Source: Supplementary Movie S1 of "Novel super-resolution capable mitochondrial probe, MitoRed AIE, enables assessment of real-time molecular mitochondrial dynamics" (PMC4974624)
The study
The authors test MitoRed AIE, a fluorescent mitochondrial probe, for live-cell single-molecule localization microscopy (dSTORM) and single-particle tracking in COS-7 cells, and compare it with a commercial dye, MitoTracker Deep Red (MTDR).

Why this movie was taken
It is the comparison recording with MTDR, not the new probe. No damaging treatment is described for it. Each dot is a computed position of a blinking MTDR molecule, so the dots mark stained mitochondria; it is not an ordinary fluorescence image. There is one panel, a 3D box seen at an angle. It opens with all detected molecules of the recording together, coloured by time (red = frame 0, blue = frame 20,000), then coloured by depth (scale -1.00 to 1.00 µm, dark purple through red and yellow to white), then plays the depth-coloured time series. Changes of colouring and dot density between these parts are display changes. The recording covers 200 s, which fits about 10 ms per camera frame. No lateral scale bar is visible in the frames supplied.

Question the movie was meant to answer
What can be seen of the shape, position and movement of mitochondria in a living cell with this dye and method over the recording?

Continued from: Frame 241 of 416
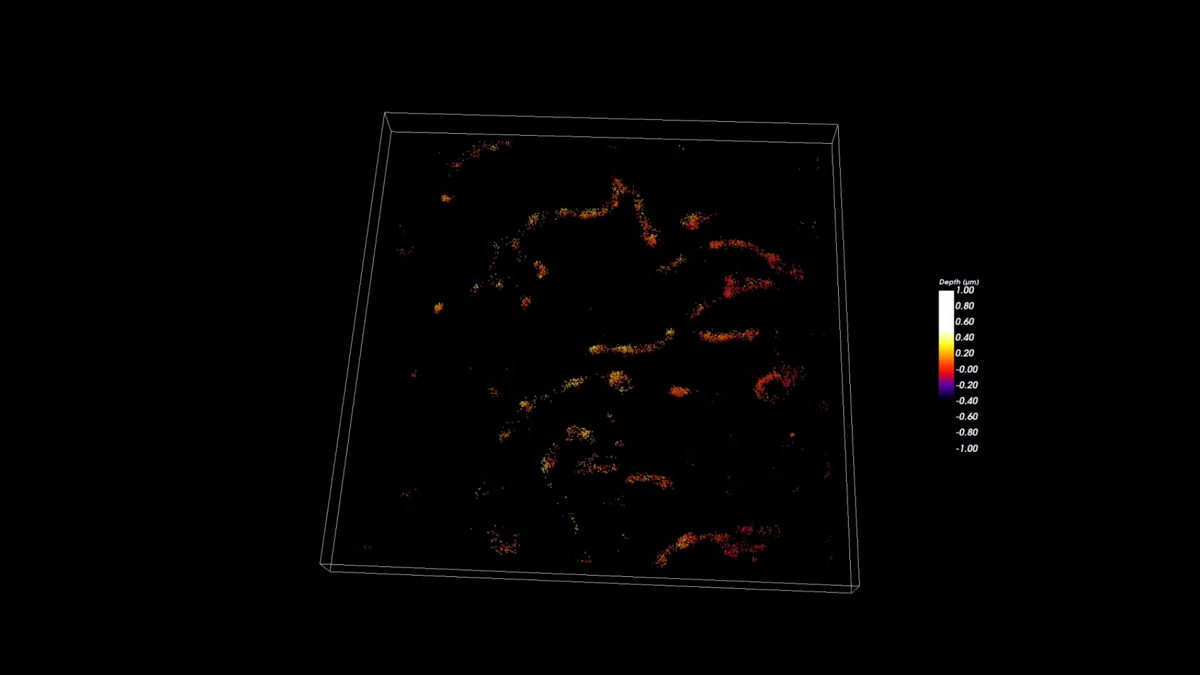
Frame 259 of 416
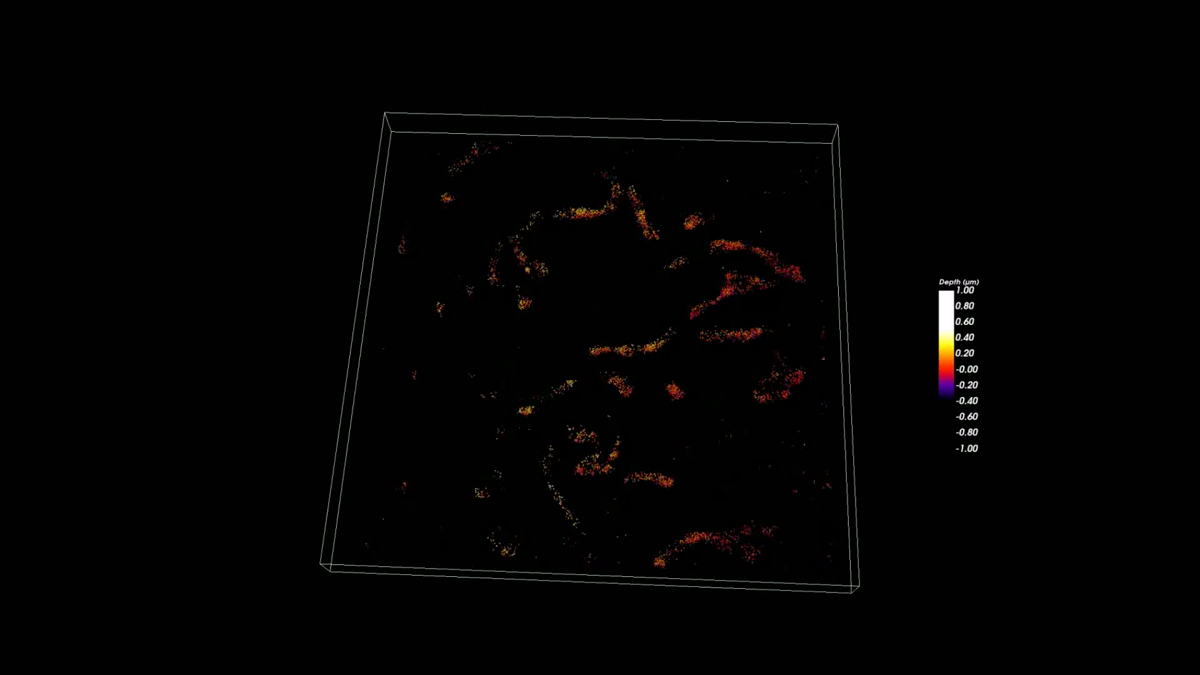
The long tubule is reshaping at its raised bend. Its straight outer flank lies beside the peak with a clear gap between them through the whole interval, and the tip of the peak leans over toward the cell centre before fading again. Fission would explain the gap, but a narrower one was present at this bend when the time series began, so two touching mitochondria drawing apart is at least as likely. It also weakens my idea of a stub with both flanks meeting below it.

The small central mitochondrion first resolves as a hollow oval and then as a short slanted rod, so if it curled into a loop, the loop was brief and did not close for long. The ring loses its rim on the side facing the cell centre, which fits a curled tubule opening, though patchy sampling remains possible.

Below centre, the short rod enclosed by the curled tubules regains an upturned arm that earlier updates had shown and then lost, by bending or better sampling. The short mitochondrion near the ring has drawn back about half its length from its closest point to the ring, so its pause is ending in a reversal. Above the straight rod, a thin bridge fills in between two clusters, more likely a narrow neck now sampled than proven fusion.

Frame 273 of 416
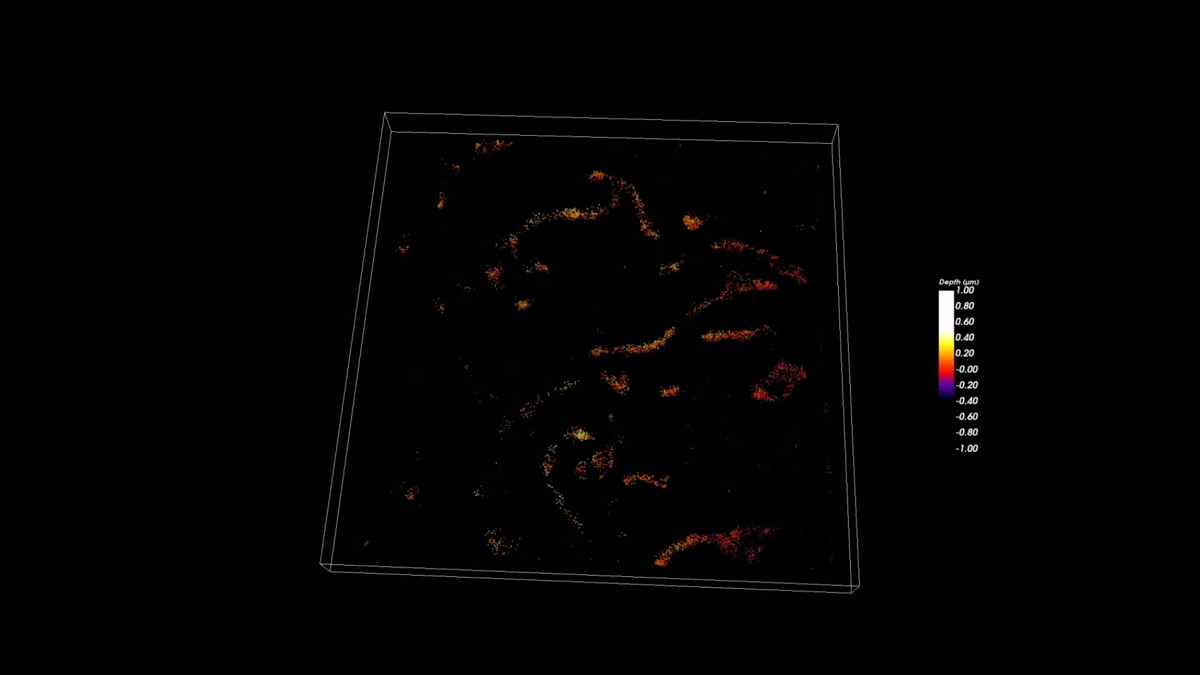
The long tubule now looks like a three-way branch. Its outer flank reaches the top of the raised bend and continues as an arm bent back toward the cell centre, while the inner flank meets it just below. The arm appears early, then persists with a well-sampled tip, so scattered blinks are unlikely to explain it. Its position supports the earlier idea that the pooled map's side branch was a later outgrowth. A motor pulling out a thin tubule could produce it, as kinesin KIF5B does in COS-7 cells (PMC7478960), but one mitochondrion sliding across another would look similar. The gap at the peak has filled, which weakens my fission reading.

The ring regains its rim on the side facing the cell centre, so its apparent opening was probably sparse sampling. The short mitochondrion nearby rounds up and then lies flat with little net travel, pausing partway back from the ring. Below centre, the enclosed short rod's upturned arm largely disappears, suggesting a brief bend or patchy sampling rather than stable growth. The straight rod and its neighbour remain separate.

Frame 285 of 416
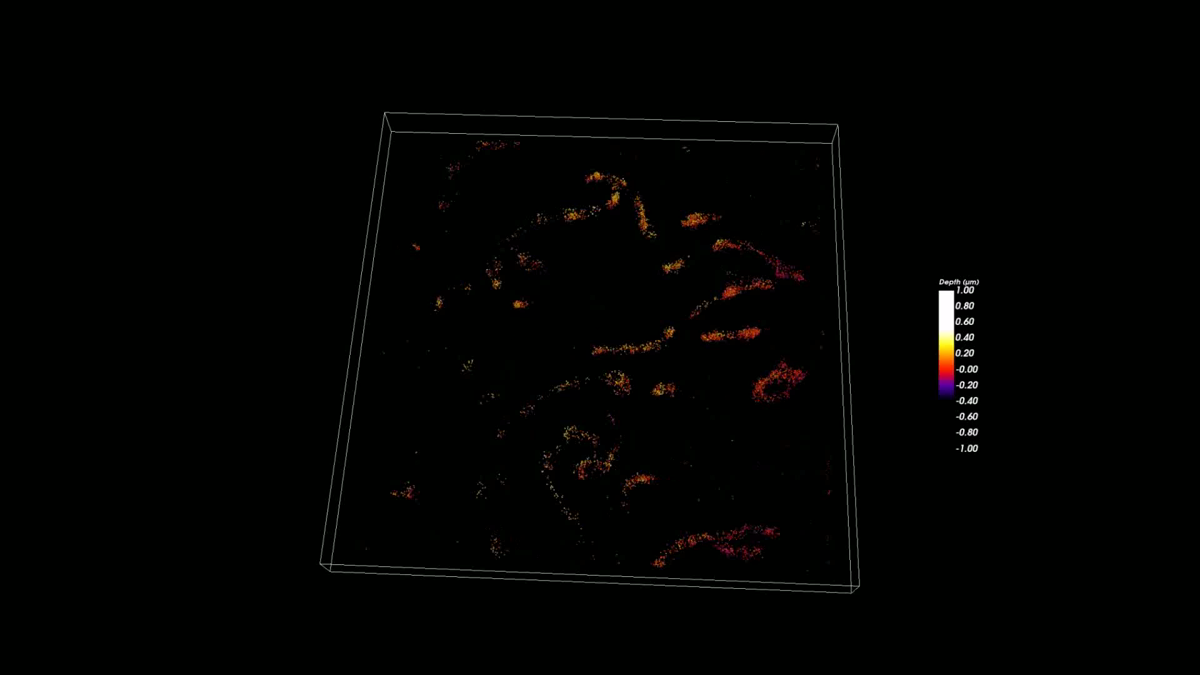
The long tubule has probably separated at its three-way branch. Its outer flank no longer reaches the peak and now ends below it as an isolated rod, while the bent-back arm is continuous with the inner flank. The gap persists through successive updates, and dense dots on both sides make missed blinks less likely. This revives the fission reading, although the flank could instead have slid off a mitochondrion it only overlapped. The fission protein Drp1 often cuts such sites in other cells but is unlabelled here.

The short mitochondrion near the ring moves away from it again: it stretches along its path and its centre returns to about where it lay before its run, with its depth reading rising too. Neighbours stay put, so this is a true reversal, perhaps a switch to an opposing motor or recoil of a tether.

The compact mitochondrion beyond the outer flank stretches into a rod with a thin tip pointing away from the tubule, then holds, which fits a motor pulling one end or a tilted body lying flatter. The curved rod below centre again shortens from its ring-side end, continuing its back-and-forth behaviour. The ring's rim is now nearly complete, strengthening the loop interpretation.

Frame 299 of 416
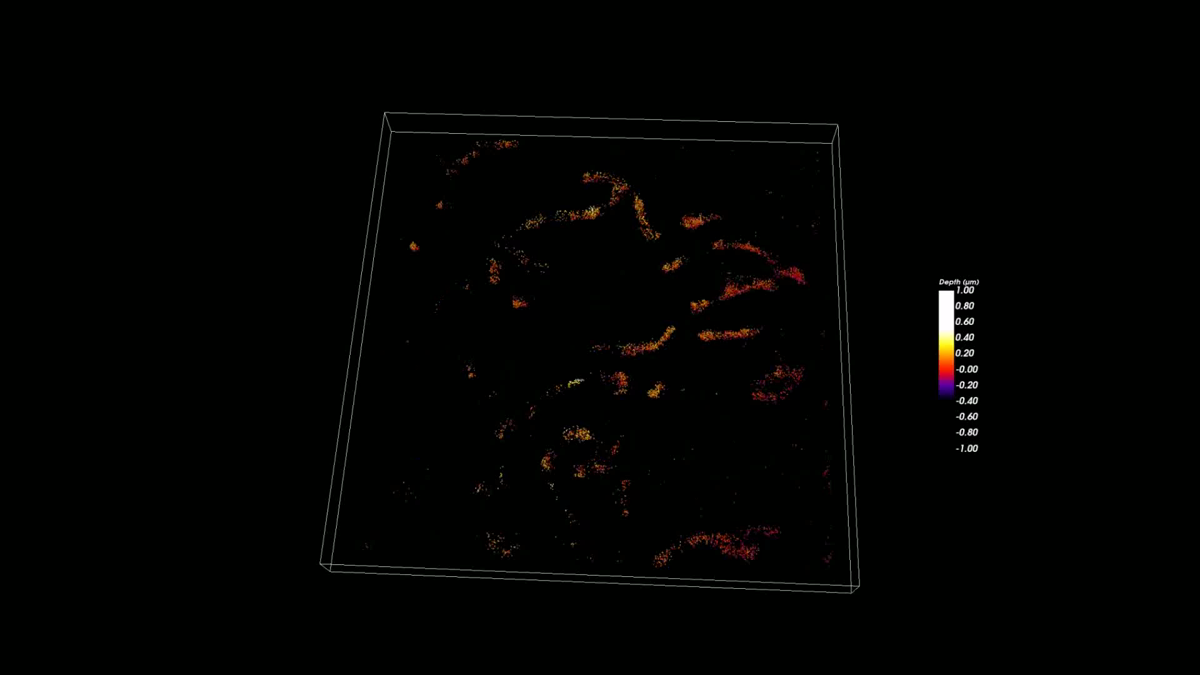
The long tubule's outer flank did not stay cut off. It reconnects with the peak, forming one line into the bent-back arm, while the inner flank stops just short; then its gap reopens and the arm joins the inner flank again. My call of probable separation was therefore premature: two overlapping tubules with shifting contact, a transient fusion and split, or uneven blinking would all look like this.

The curved rod below centre loses its whole ring-side arm, first becoming a compact cluster and then a sparse upright strip at its other end. That matches its late time coding, so its back-and-forth may now be giving way to net retraction or sliding.

Above the straight rod, a thin tail gathers into a dense bead that persists beyond a narrow neck. Constriction or material moving into the tail could explain it, but the sparse neck does not prove fission. The short mitochondrion near the ring turns upright and creeps a little further from the ring, so it now lies just beyond the place where it began.

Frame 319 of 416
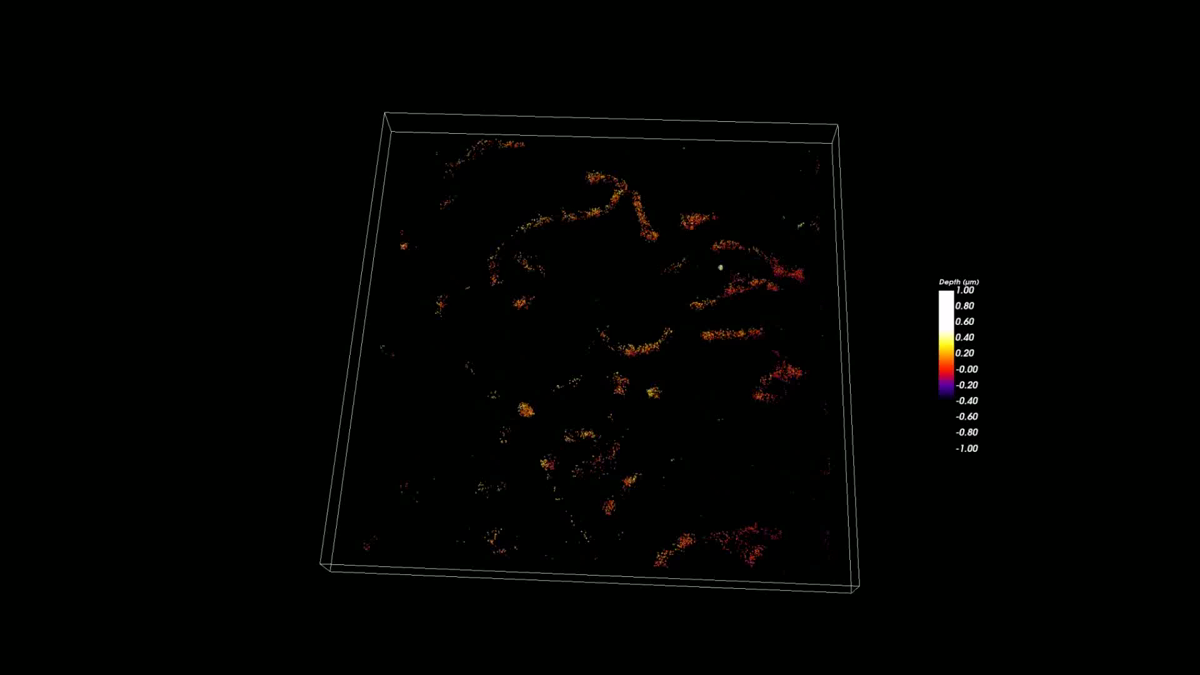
The mitochondria continue to reshape at their ends. The tubule beside the straight rod raises its far tip; the arm thins partway through, then returns, turning the tubule into a shallow U. Bending or a pull at the tip could do this, while the straight rod stays put and their gap remains open.

Below and to the left of this pair, a compact mitochondrion appears where there were only scattered dots, then stays and becomes denser. The slender neighbour beside it thins meanwhile, so it may have slid in and rounded up, though entry into the detectable depth is possible. The upright strip below centre tilts as its lower end swings away from the ring, then resolves into two clusters. A gap also opens in the large lower-right mitochondrion. Either could be early fission, but both gaps are too recent to exclude missed blinks.

The bead above the straight rod stretches back toward its parent body, weakening the idea that it was pinching off. The long tubule's outer flank still stops just short of the peak.

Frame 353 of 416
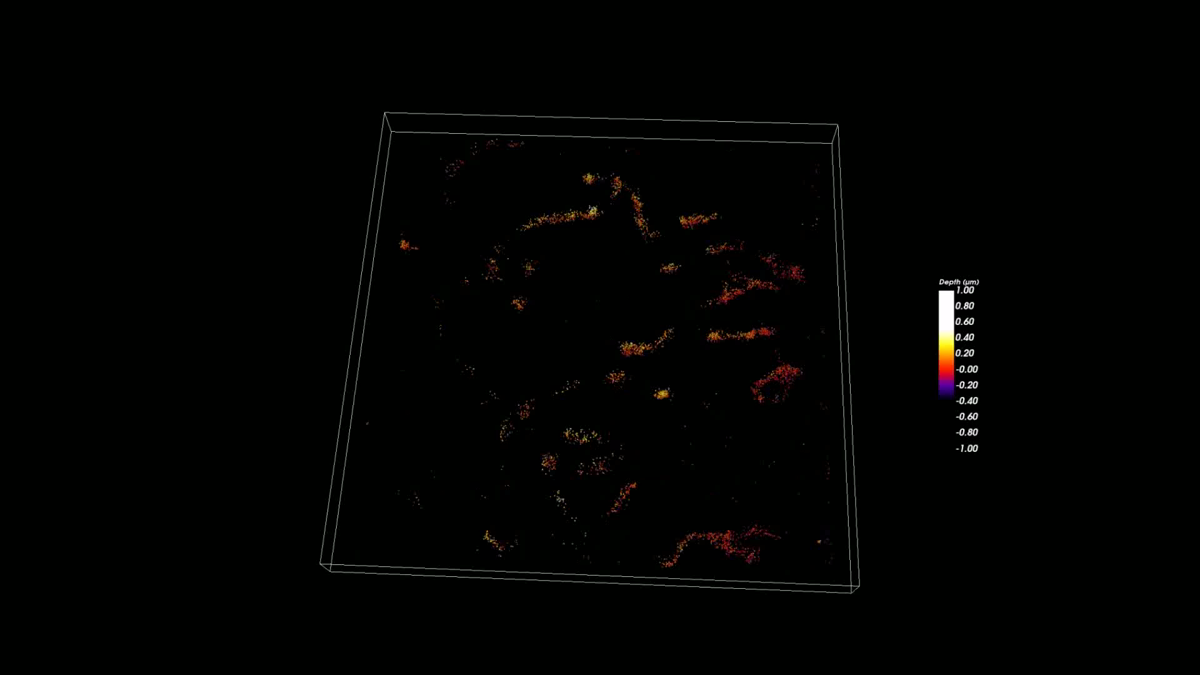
The mitochondria show slow sliding and continued end reshaping, and two suspected breaks close. The strip below centre fills in as one slanted rod and the gap in the lower-right mitochondrion is bridged, so those gaps were probably missed blinks. The bead above the straight rod rejoins its body and its tail shrinks, which argues against pinching off.

The straight rod creeps further from its tubule neighbour, its near end now withdrawing as its far end advances. The short mitochondrion near the ring turns again and edges back toward the ring by about half its length, so it shuttles rather than running one way. Both movements are much slower than the short one's first run, perhaps weak or intermittent motor pulling. The U-shaped tubule loses its far arm late, as its base thickens, suggesting folding or retraction, though that arm has thinned and returned before.

The arched mitochondrion above the bead separates into two pieces early and stays so. Fission is possible, but a thin, poorly sampled neck could persist. In the long tubule, contact shifts again: the outer flank meets the peak, then the upright end of the inner flank thins and stops short, so its connections remain unresolved.

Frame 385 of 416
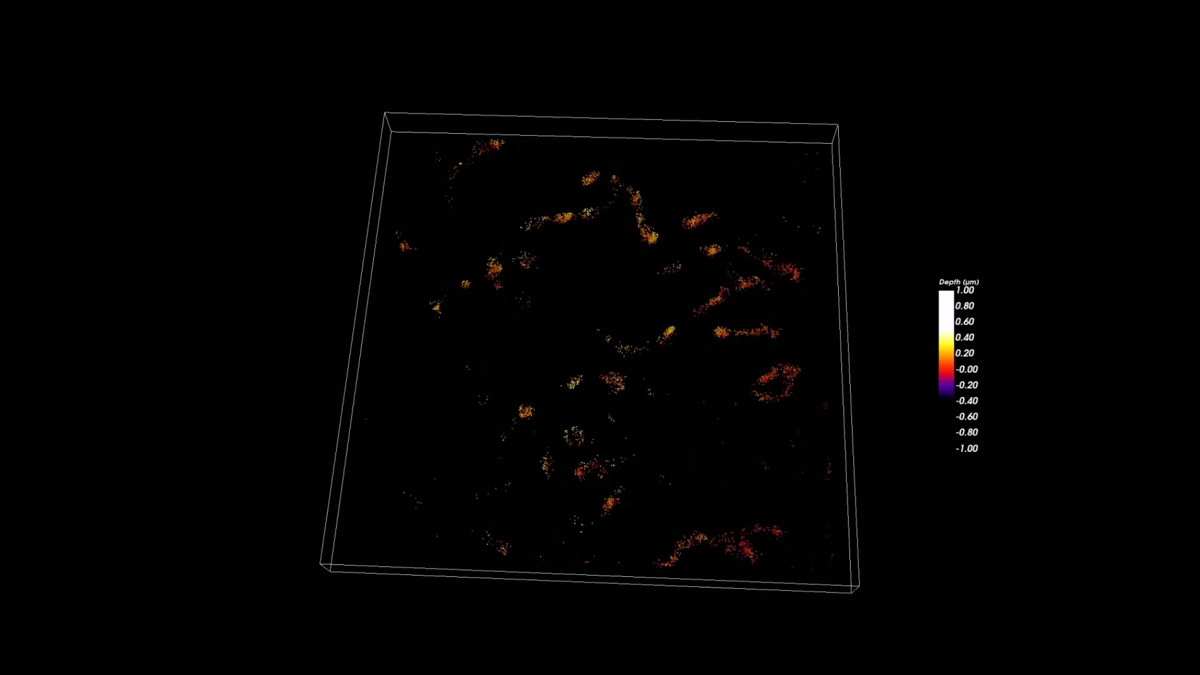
The mitochondria mostly reshape in place, and two apparent losses are reversed. The two pieces of the arched mitochondrion above the bead are bridged by a thin line of detections that lasts through two updates, although a narrow gap returns at the end. My fission suggestion is therefore weaker: a thin neck probably persisted, though brief refusion is possible. The U-shaped tubule also regains its far arm, so its loss was not lasting retraction. The straight rod keeps sliding slowly away from it.

The slanted strip below centre loses its upper end early and stays a compact cluster, which fits end withdrawal or tilting more upright.

The short mitochondrion near the ring backs away from it once more, pivots, and is then nearly absent for the last two updates. A cluster of similar depth builds beyond the compact mitochondrion, in the place of its slender neighbour, but no clear path links them; loss from the detectable depth or fewer blinks is as likely as a run there.

The long tubule's bent-back arm lines up first with the outer flank and then with the inner one. In the last two updates the inner flank's upright part is empty of detections while its base and the arm stay well sampled. The flank has probably pulled away or been cut there, though it might only have left the detectable depth.

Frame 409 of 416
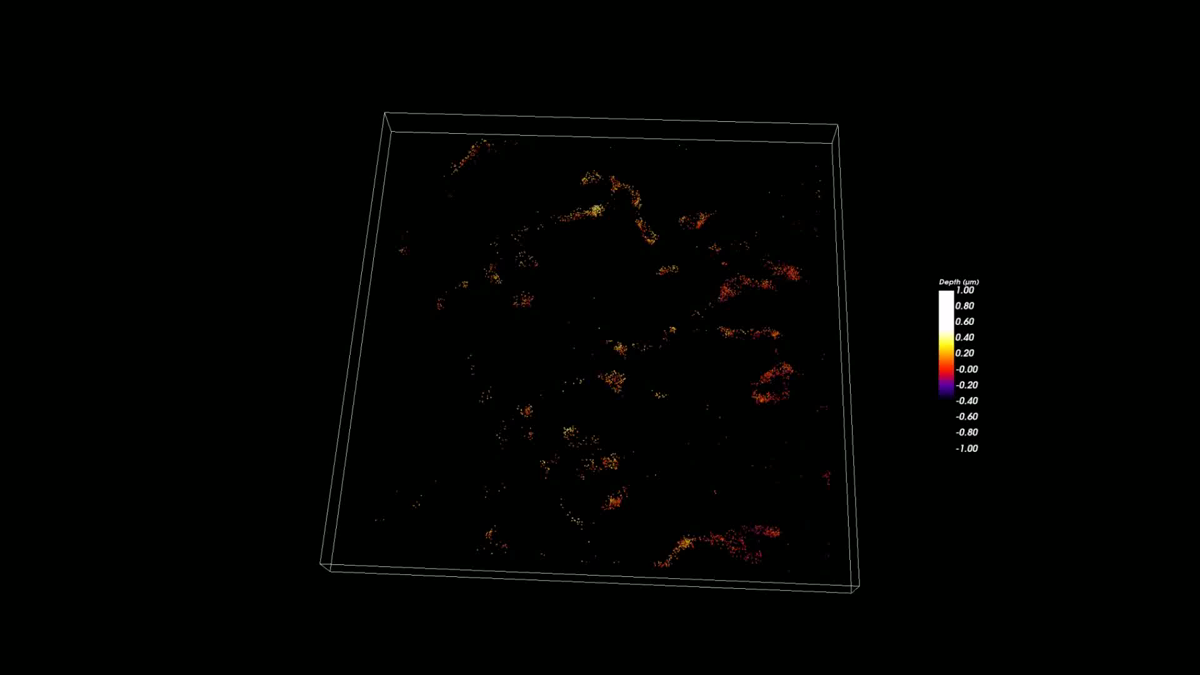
The mitochondria finish the recording still mostly anchored, with movement again confined to ends and a few small organelles. The long tubule's peak joins its outer flank, while the inner flank's upright part stays almost empty for a fourth update in a row, some 20 s. This is the emptiest gap the organelle has shown, so separation of the inner flank is now likely, by fission or by parting of two tubules that only touched.

Above the straight rod, the lower tubule draws its tail toward its body over successive updates: detections gather into a dense end and only scattered dots remain where the tail lay. Retraction or folding would explain this better than fission, since no well-sampled fragment is left behind. The front piece of the arched mitochondrion thins to scattered dots, so its link to the rest cannot be judged. The straight rod's near end withdraws a little more, leaving the rod about half its length from where it began.

A sparse cluster returns near the last position of the short mitochondrion beside the ring, while the cluster beyond the compact mitochondrion spreads back into a slender trace. My suggestion that the short one might have run there is therefore weaker; poor sampling or a depth change fits better.

On the far side of the cell, a compact mitochondrion fills in and stays as its neighbour thins, perhaps by transfer, though sparse dots were already there. The final pattern is held, so its stillness does not show arrest.

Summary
Mitochondria in a COS-7 cell form tubules that motors, anchoring, fission and fusion normally reshape and position. Movie frames 1-152 show pooled maps; from 153 the 200 s time series plays as 38 updates, about 5 s each if they divide the recording evenly, so the seconds below are approximate.

Most mitochondria stayed anchored while their ends changed. The straight rod lost its arch by frame 213 and slid about half its length away from its tubule neighbour, its near end clearing only after frame 345 (about 150 s). The curved rod below centre withdrew from its ring-side end by frame 299 (about 110-120 s) after early back-and-forth, and finished as a compact cluster. The short rod beside the curved mitochondrion moved away from it in the first 40 s. The long tubule raised a peak by 213 (about 45 s) and a lasting bent-back arm from 265 (about 90 s).

The short mitochondrion near the ring shuttled. It ran about one body length toward the ring in some 10 s (185-193), was back at its start by 285 and just beyond it by 299, then edged toward the ring and away again before it was almost lost from view.

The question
The movie answers partly. It shows shape well: separate rods, curved tubules and a ring-like organelle (frames 1, 153, 241). It shows position, mostly in a shallow layer about 0-0.4 µm deep in the pooled map (frame 81), but the same organelles read about 0.1 µm lower in the series, which limits vertical tracking. It shows movement: rods displaced in opposite directions, a short mitochondrion reversing, and a tubule changing shape (compare 153, 193, 299, 409), while neighbours stayed put. It does not establish fission or fusion, because gaps repeatedly opened and closed as sampling changed; the best candidate is the long tubule's inner flank, whose upright part stayed almost empty from 379 to the end. Speeds cannot be measured without a lateral scale, and one recording with one dye cannot rank MTDR against MitoRed AIE. The tubules did not generally break up or swell into rounded, hollow bodies, as mitochondria do in the paper's light-induced fragmentation movie, but milder light effects cannot be excluded: red light at such intensities spares most cells yet slows microtubule growth (PMC4611486).

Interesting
First, the long tubule's peak became a bent-back arm (213-273) whose contacts with both flanks kept changing until the inner flank's link emptied. This could be motor-driven branching, as KIF5B pulls thin tubules from mitochondria in COS-7 cells (PMC7478960), followed by fission, or two mitochondria sliding across each other; a gap at the bend at the start (153) favours the second. I am confident that the arm appeared, but unsure of continuity. Imaging a photoactivated matrix protein alongside labelled microtubules would test whether contents are shared.

Second, the short mitochondrion moved toward the ring and back (153, 193, 285, 299). Switching between opposing motors would explain it, as would recoil from a tether. I am confident of the reversal, since it was followed through every update until about 379. Faster tracking with labelled microtubules, then kinesin or dynein inhibition, would distinguish these.

Third, the ring kept an empty centre throughout (1, 241, 409). It may be a closed loop or a curled tubule; in other cells, ring-shaped mitochondria are a stress-associated form (PMC12377718). I am fairly sure of the looped shape, but not of closure or stress. Electron microscopy of the same cell, plus recordings with lower light or antioxidants, would test both.

